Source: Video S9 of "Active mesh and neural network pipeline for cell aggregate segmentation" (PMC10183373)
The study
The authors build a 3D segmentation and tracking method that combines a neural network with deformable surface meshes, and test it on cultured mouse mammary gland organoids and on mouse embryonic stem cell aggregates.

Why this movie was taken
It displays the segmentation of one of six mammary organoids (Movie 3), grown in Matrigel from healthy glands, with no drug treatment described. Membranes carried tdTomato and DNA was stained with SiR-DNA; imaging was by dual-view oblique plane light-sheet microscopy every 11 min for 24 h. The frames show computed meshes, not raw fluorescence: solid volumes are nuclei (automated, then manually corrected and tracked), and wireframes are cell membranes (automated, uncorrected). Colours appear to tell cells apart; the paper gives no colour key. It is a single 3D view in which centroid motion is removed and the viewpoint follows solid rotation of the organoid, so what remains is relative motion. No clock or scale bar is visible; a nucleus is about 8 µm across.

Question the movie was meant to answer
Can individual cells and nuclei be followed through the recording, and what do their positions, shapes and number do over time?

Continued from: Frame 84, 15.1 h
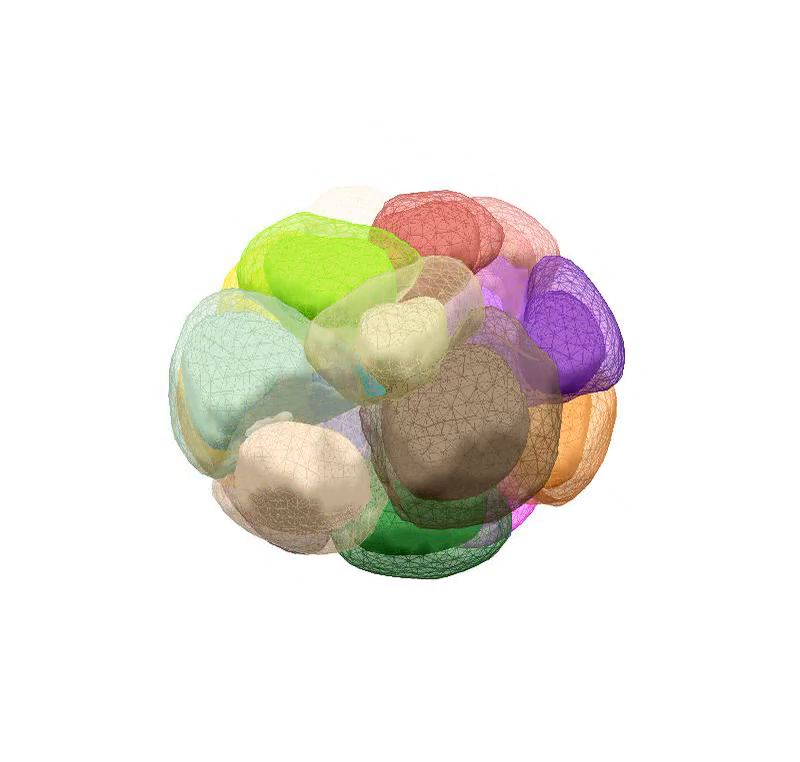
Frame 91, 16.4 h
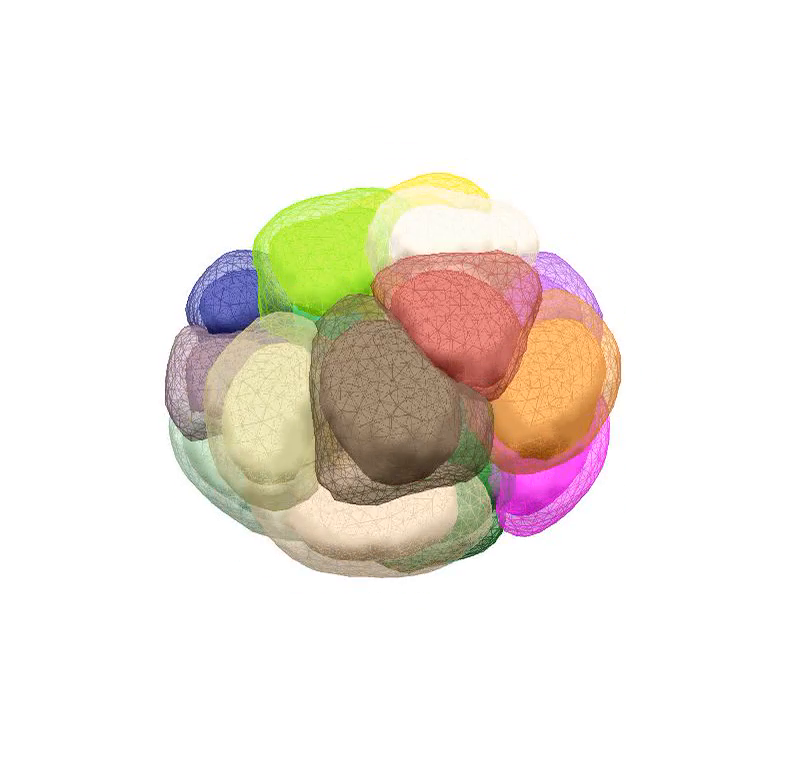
The organoid completes another T1-like exchange at the front. The upper-pole cell that had recently wedged in touches the cell descending from the pole beside it at 15.5 to 15.6 h. That contact parts by 16.0 h, leaving a small opening onto a deeper cell. The front cell pushes up through it and meets the upper-flank cell by 16.4 h, while the wedging cell is displaced to the opposite flank. Most of this happens after 15.6 h, probably through actomyosin-driven contact remodelling and crawling.

The cell on the lower flank spreads along the lower pole and largely covers the lower-pole cell, and far-flank cells rise. This shared sense of circulation may include residual rotation, but the upper-flank cell stays nearly in place as its neighbours swap.

The displaced cell's nucleus elongates along its path, while the lower-flank cell's nucleus broadens and flattens, consistent with spreading, though viewing angle contributes. No division is evident; cells appearing at the margins are probably re-exposed.

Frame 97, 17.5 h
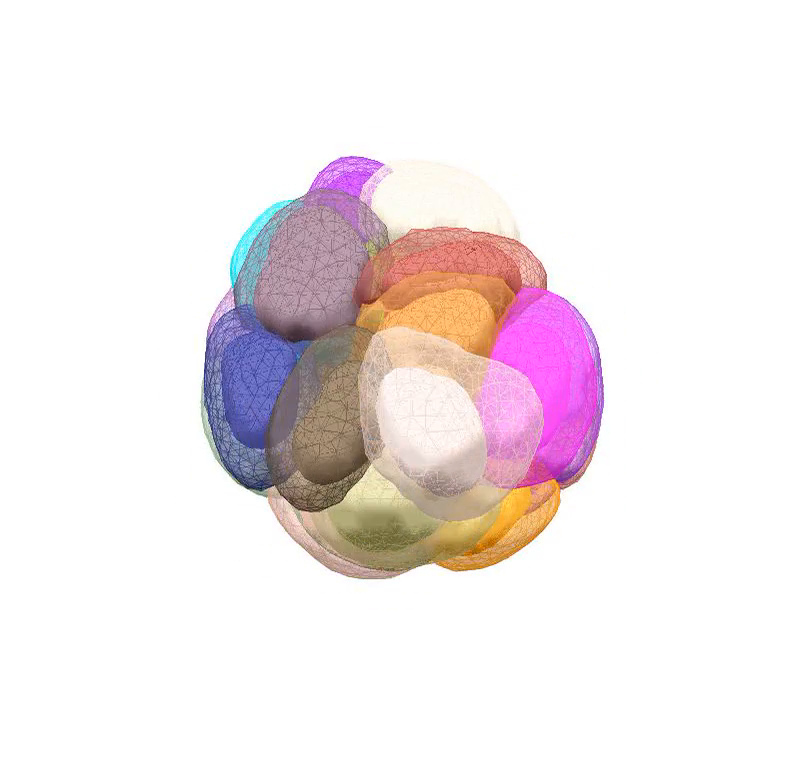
The front cell probably divides. From 16.9 h it broadens over its neighbours, and by 17.3 h it has a large, smooth outline around a compact nucleus, consistent with mitotic rounding. At 17.5 h its territory holds two touching cells, one on either side of its former position. One keeps the parent's identity, but its exposed nucleus falls to about a third of its former area, partly through overlap; the other is new. No metaphase plate is caught. Parentage is not certain: the neighbour at the lower pole loses its identity in the same step and another new identity appears there, so that cell could be the parent, or have divided or been relabelled too. The front nucleus's abrupt shrinkage still favours the front cell.

Before this, a buried flank cell emerges by 16.7 h and climbs past its descending neighbour, overlapping and finally hiding the upper-pole cell. These opposite paths argue against residual rotation alone and suggest active crawling. The recently displaced flank cell moves to the lower pole.

On the opposite flank, one nucleus lengthens by 17.1 h, then shortens as its cell wedges between the upper-flank and front cells, breaking their contact by 17.3 h. Reversible squeezing is probable, though viewing angle contributes.

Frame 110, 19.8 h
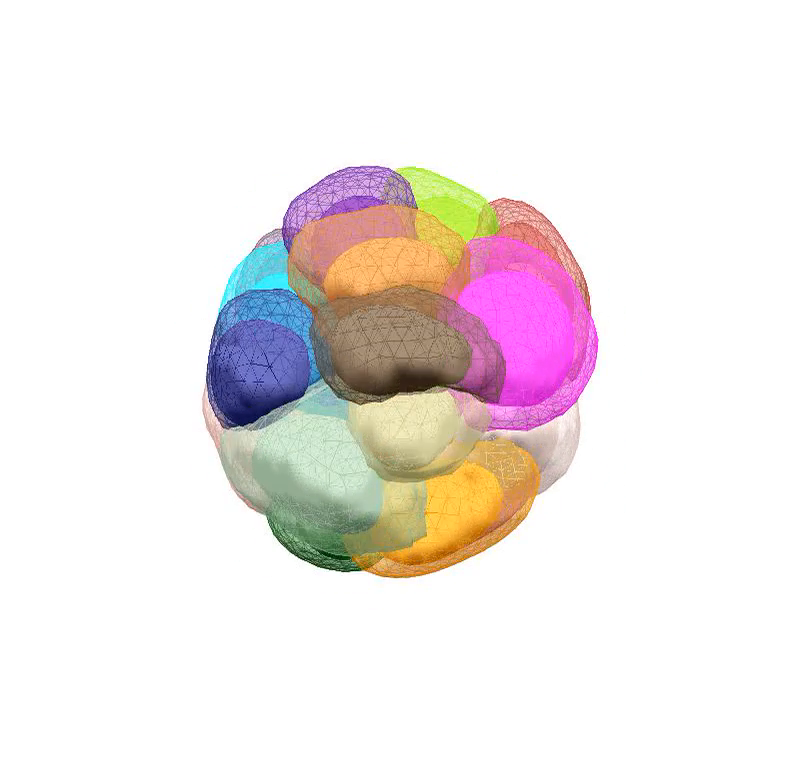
The two front cells, probably the new sisters, separate within about an hour. Both nuclei broaden by 17.8 h, as expected of post-mitotic re-expansion, which supports division. The neighbouring flank cell then wedges between the pair, meeting the sister that stays in front by 18.5 h, while the other moves to the flank. Thus motility again probably disperses daughters.

A second exchange follows below the remaining sister. One cell rises from the lower flank, covers the lower-pole cell and reaches this sister by 19.1 h. It then falls back, and a cell that appears to be the buried one resurfaces between them by 19.8 h, a reversible T1-like change. The sister's nucleus swings crosswise as its cell extends over the wedging neighbour, probably by crawling, though viewing angle contributes.

Residual rotation may add to this motion, but one flank cell stays nearly in place. The wedging cell's nucleus looks small at 17.8 h, then enlarges; division is possible, but partial concealment fits equally well.

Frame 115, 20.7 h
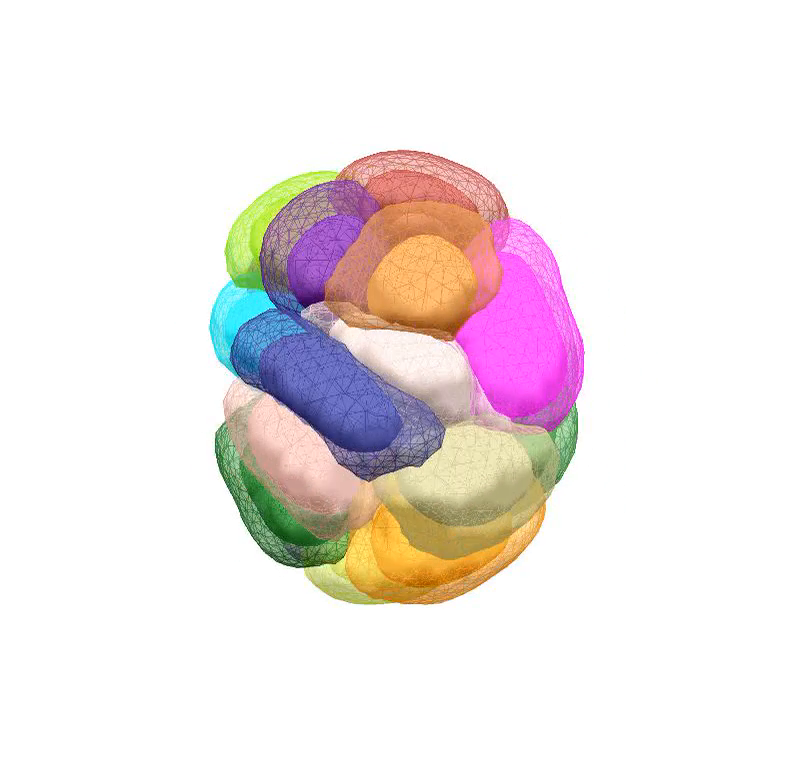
The flank cell crawls diagonally across the front of the organoid as a wedge. It points toward the lower front by 20.2 h, touches the cell below the front cell by 20.4 h, and then overlaps the front territory. Its nucleus, rounded at first, is strongly elongated along this path by 20.7 h, with cell body extending ahead: probably actomyosin-driven protrusion plus squeezing, though viewing angle contributes. Behind it, another flank cell comes into view.

The front cell abruptly carries a new identity by 20.2 h, but its nucleus keeps the same place and crosswise shape. The new label is the one already borne by its probable sister, which is still visible elsewhere in the companion view, so two cells now share a label. Relabelling is therefore likelier than division, and no metaphase plate or new sister appears.

The large lower-flank cell shifts toward the lower pole, then vanishes between 20.5 and 20.7 h as others become exposed there. It was fully exposed in the companion view just before, so division or relabelling fits better than concealment. Upper-pole cells circulate together, so residual rotation probably adds, but one lower-flank cell moves against its descending neighbours.

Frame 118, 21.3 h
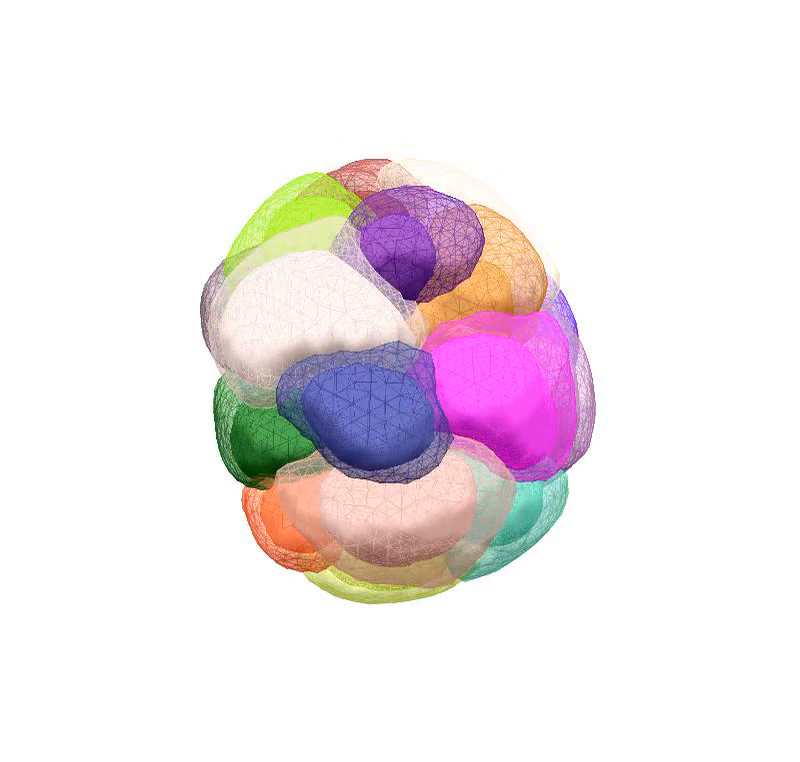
The half-buried cell behind the wedging flank cell now squeezes out and crosses to the upper flank, completing another T1-like exchange. Between 20.7 and 20.9 h it extends past the wedging cell, its nucleus stretched into a long arc, and by 21.1 h it has lost contact with the lower-front cell. The wedging cell fills the front and meets the opposite flank cell as that cell moves inward and down, a contact clear by 21.3 h. The emerging nucleus ends broad and the wedging nucleus shortens, consistent with relief from squeezing, though viewing angle contributes.

An upper-pole cell passes the emerging cell in the opposite direction, so residual rotation alone fails; active crawling is probable. Meanwhile, a lower-flank cell spreads along the lower pole, covering the lower-front cell.

One lower-pole cell vanishes by 20.9 h and the lower-front cell by 21.3 h, with differently identified cells nearby each time. Seen from another side, both were well exposed one frame earlier and the replacements lie among the same neighbours, so division or relabelling fits better than simple concealment; no mitotic figure is visible.

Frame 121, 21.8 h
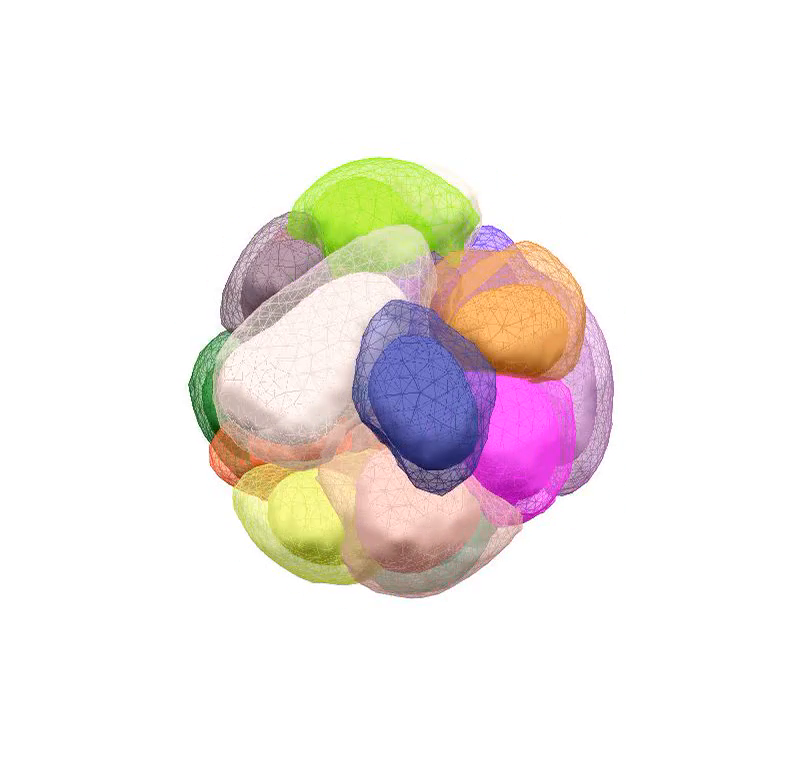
The front cell wedges upward between its two flanking neighbours as they close over the cell beside the upper pole. It turns from lying crosswise to nearly upright, mostly by 21.6 h, ending against the upper cell on the opposite flank. That cell comes forward and down while the broad upper-flank cell extends across from the other side, so the cell between them is almost buried by 21.8 h: probably a contact-shrinking exchange powered by crawling and actomyosin.

The broad cell also slides down over its lower-flank neighbours, its nucleus elongating diagonally by 21.6 h, consistent with stretching as it spreads, though viewing angle contributes. The cell behind it rises as it descends, so residual rotation alone cannot explain the motion.

At the lower pole, a previously covered cell reaches the surface mainly after 21.6 h, while another is hidden beneath the spreading lower-pole cell. This directly shows concealment and re-exposure, which can mimic gain or loss. No division is evident.

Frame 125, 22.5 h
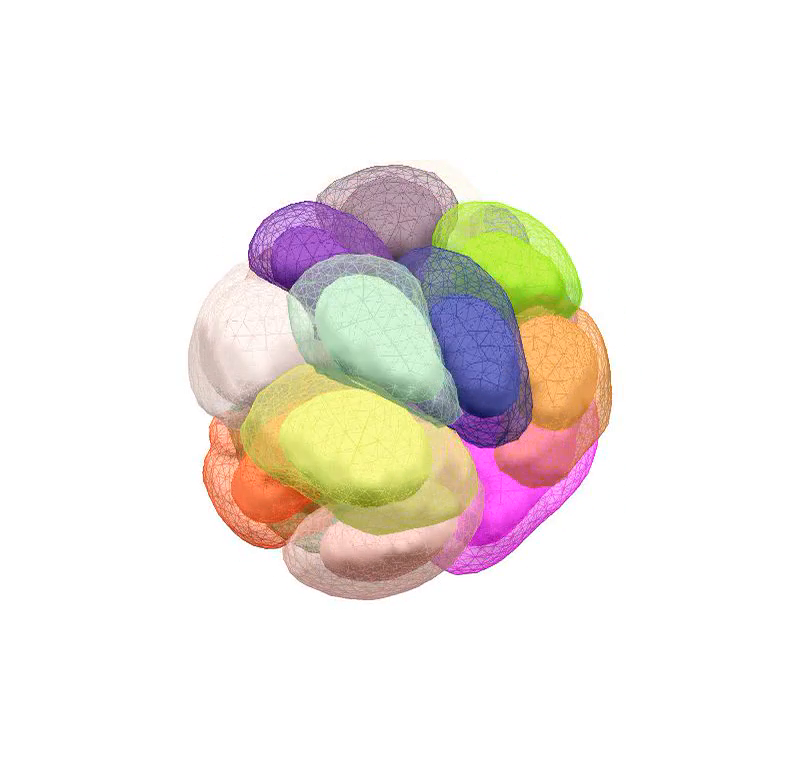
The broad upper-flank cell now gives up the front, and a cell from the lower flank spreads in, completing another exchange. The broad cell withdraws its upper extension and retreats outward. By 22.2 h this exposes a neighbour that touches the front cell. The lower-flank cell slides over its lower-pole neighbour to lie along the front cell by 22.4 h, separating those two at the surface. Its nucleus widens along the way, consistent with spreading, though viewing angle contributes.

A gap between the broad and front cells shows a deeper cell at 22.4 h, then by 22.5 h a cell of another identity fills it, partly covering the front cell. The broad cell's nucleus looks indented before this and smaller afterwards, so division is possible, but no mitotic figure is visible; relabelling or rapid surfacing fits too.

Peripheral cells circulate in one sense, so residual rotation probably adds. Yet one upper-flank cell passes behind its neighbour to the pole, which needs active rearrangement.

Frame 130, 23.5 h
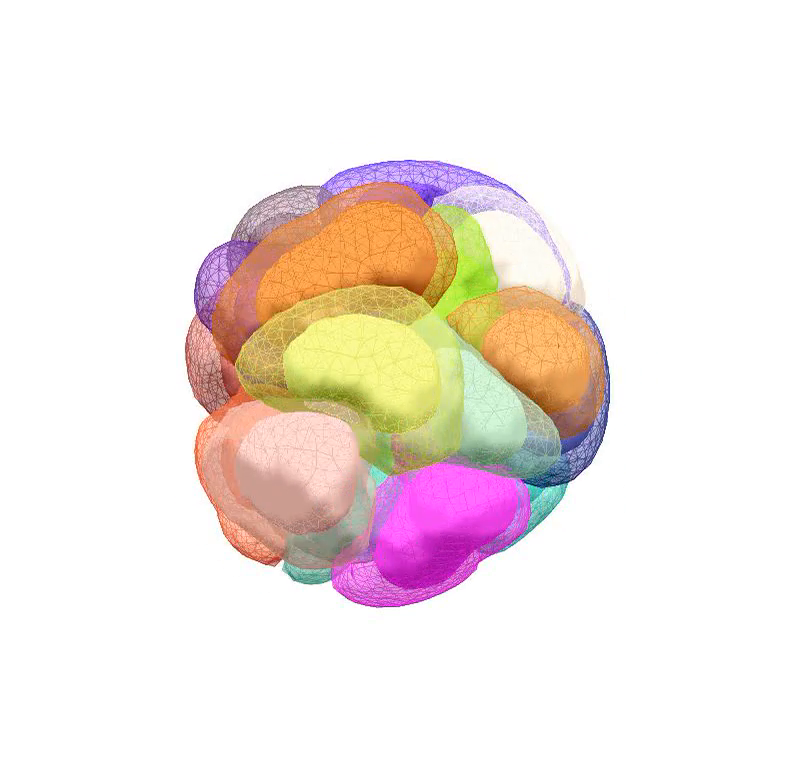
The broad flank cell's nucleus is drawn out into a waist, but it probably does not divide. Its nucleus lengthens by 22.9 h and becomes dumbbell-shaped at 23.1 h. At 23.3 h the two lobes appear as two adjoining cells, the original and a newly identified one, for a single frame. By 23.5 h the original identity is gone, and the new one has one long, waisted nucleus spanning the same region. A squeezed nucleus briefly split by the segmentation and then relabelled fits this best; two young daughters merged in segmentation remain possible.

The cell that had recently come to the front then displaces the former front cell to the lower flank by 23.1 h, gaining contact with the upper-flank and far-flank neighbours in a T1-like exchange. Its nucleus narrows, then broadens, suggesting reversible squeezing.

The lower-pole cell climbs onto its flank neighbour; by 23.5 h the nucleus of the cell now at the front is indented on the side facing it, probably by crowding. Many cells circulate together, but the upper-flank cell moves inward against that sense, so active rearrangement still contributes.

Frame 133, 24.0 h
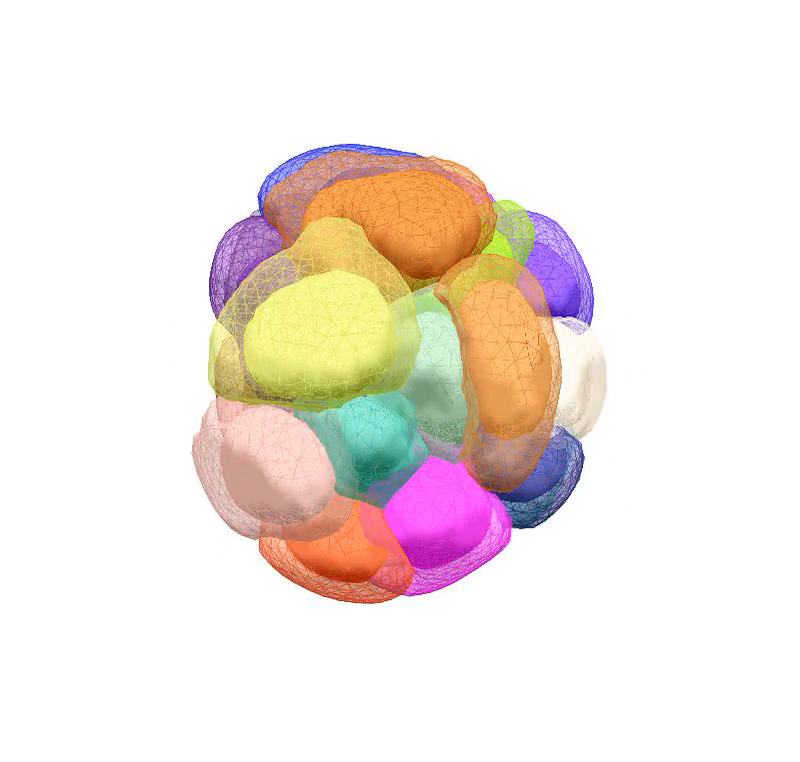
The organoid opens a space between four cells, and a deeper cell surfaces through it while a flank cell spreads over the front. The front cell shifts toward the upper flank as its lower-flank neighbour moves outward, so a buried cell surfaces above the lower-pole cell, mostly after 23.8 h. The partly covered cell beside the front cell turns upright, then is overlapped by the opposite flank cell, whose round nucleus elongates as it spreads. The front cell's nucleus loses its indentation and broadens, consistent with reversible squeezing, though viewing angle contributes.

Cells approach the lower pole from both flanks, so residual rotation alone fails; crawling and contact remodelling probably continue.

The waisted nucleus near the upper pole stays single and elongated, which weakens the late-division reading and favours squeezing. About fourteen cells are discernible now, against ten or eleven initially, consistent with net proliferation, though hidden cells limit the count. Neighbour exchange has not settled by 24 h.

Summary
This mammary organoid behaves as a cohesive but fluid epithelium: its cells stay packed together while continually changing neighbours, exposed nuclei shifting about 1 to 2 µm per frame. From 0 to 8 h the cells slide past, cover and uncover one another, with rosette-like closure near 2 h and a slowing from about 6.5 to nearly 8 h. One best-fit rigid turn per frame explains only about a quarter of this motion, against nearly half in the view of the same organoid without rotation correction, so most of it is relative. Actomyosin-driven crawling and cadherin contact remodelling probably drive the exchanges; in other epithelia actomyosin regulates such junction changes [PMC5703647], but neither was imaged here.

Proliferation overlaps with this motion. The best-supported divisions are at the upper flank (8.0 to 8.2 h), lower pole (8.4 to 8.5 h), lower flank (11.3 to 11.5 h) and front (11.5 to 11.6 h, after rounding). The companion view adds probable far-side divisions near 11.6 and 13.8 h. A front division near 17.5 h is probable, and later candidates are ambiguous. T1-like exchanges continue from 12 to 24 h, often reversing within an hour or two. Nuclei lengthen, bend or become indented between neighbours and broaden once exposed. By 24 h about fourteen cells are discernible, against ten or eleven at the start, and the outline is about a third larger in area and taller between its poles.

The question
Partly answered. Exposed cells and nuclei can be followed for tens of minutes to hours, and their positions change clearly: neighbours exchange throughout, as at 1.3, 2.7, 13.5, 16.4 and 24.0 h. Nuclear shape also changes, notably at 13.1, 20.7 and 20.9 h, although viewing angle and overlap contribute. Number rises, supported by 8.0 to 8.5 h and 11.3 to 11.6 h; combining both views gives roughly thirteen cells at first and nineteen or twenty at the end, still a minimum. Labels are not fully reliable: the 20.2 h change is probably relabelling, the 23.3 h pair probably one nucleus split for a frame, and 22.5 h stays unresolved. No metaphase plate was seen and no death was evident. These views cannot verify full-length tracking; the 3D tracks and raw fluorescence could.

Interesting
1. Probable sisters separate quickly: the 8.5 h pair within about an hour, the 17.5 h pair similarly if they are sisters, whereas the 11.6 h pair still touched at 12.2 h. Motility may mix clones early; clonal dispersion is reported in the mammary gland itself [PMC5093309]. Confidence is moderate, because parentage is inferred. Sparse lineage labelling and 3D sister distances, with and without myosin inhibition, would test this.

2. Nuclei appear to deform reversibly as cells wedge between neighbours (13.1 to 13.5 h, 20.7 to 21.3 h), so the nucleus may limit exchange speed. Confidence is moderate, given the projection. Measuring 3D nuclear shape and volume against contact changes, then altering lamin A/C, would test this.

3. Coherent circulation left after rotation correction is usually small but not constant: it could account for about half the motion at 14.4 to 15.1 h and much less around 12 h or after 22 h. Surface and deeper cells may then rotate at different rates, shearing contacts and promoting exchange. Confidence is low, because imperfect correction could mimic it. Refitting rotation from the tracked nuclei and comparing residual velocity with depth, with and without integrin blockade, would test this.

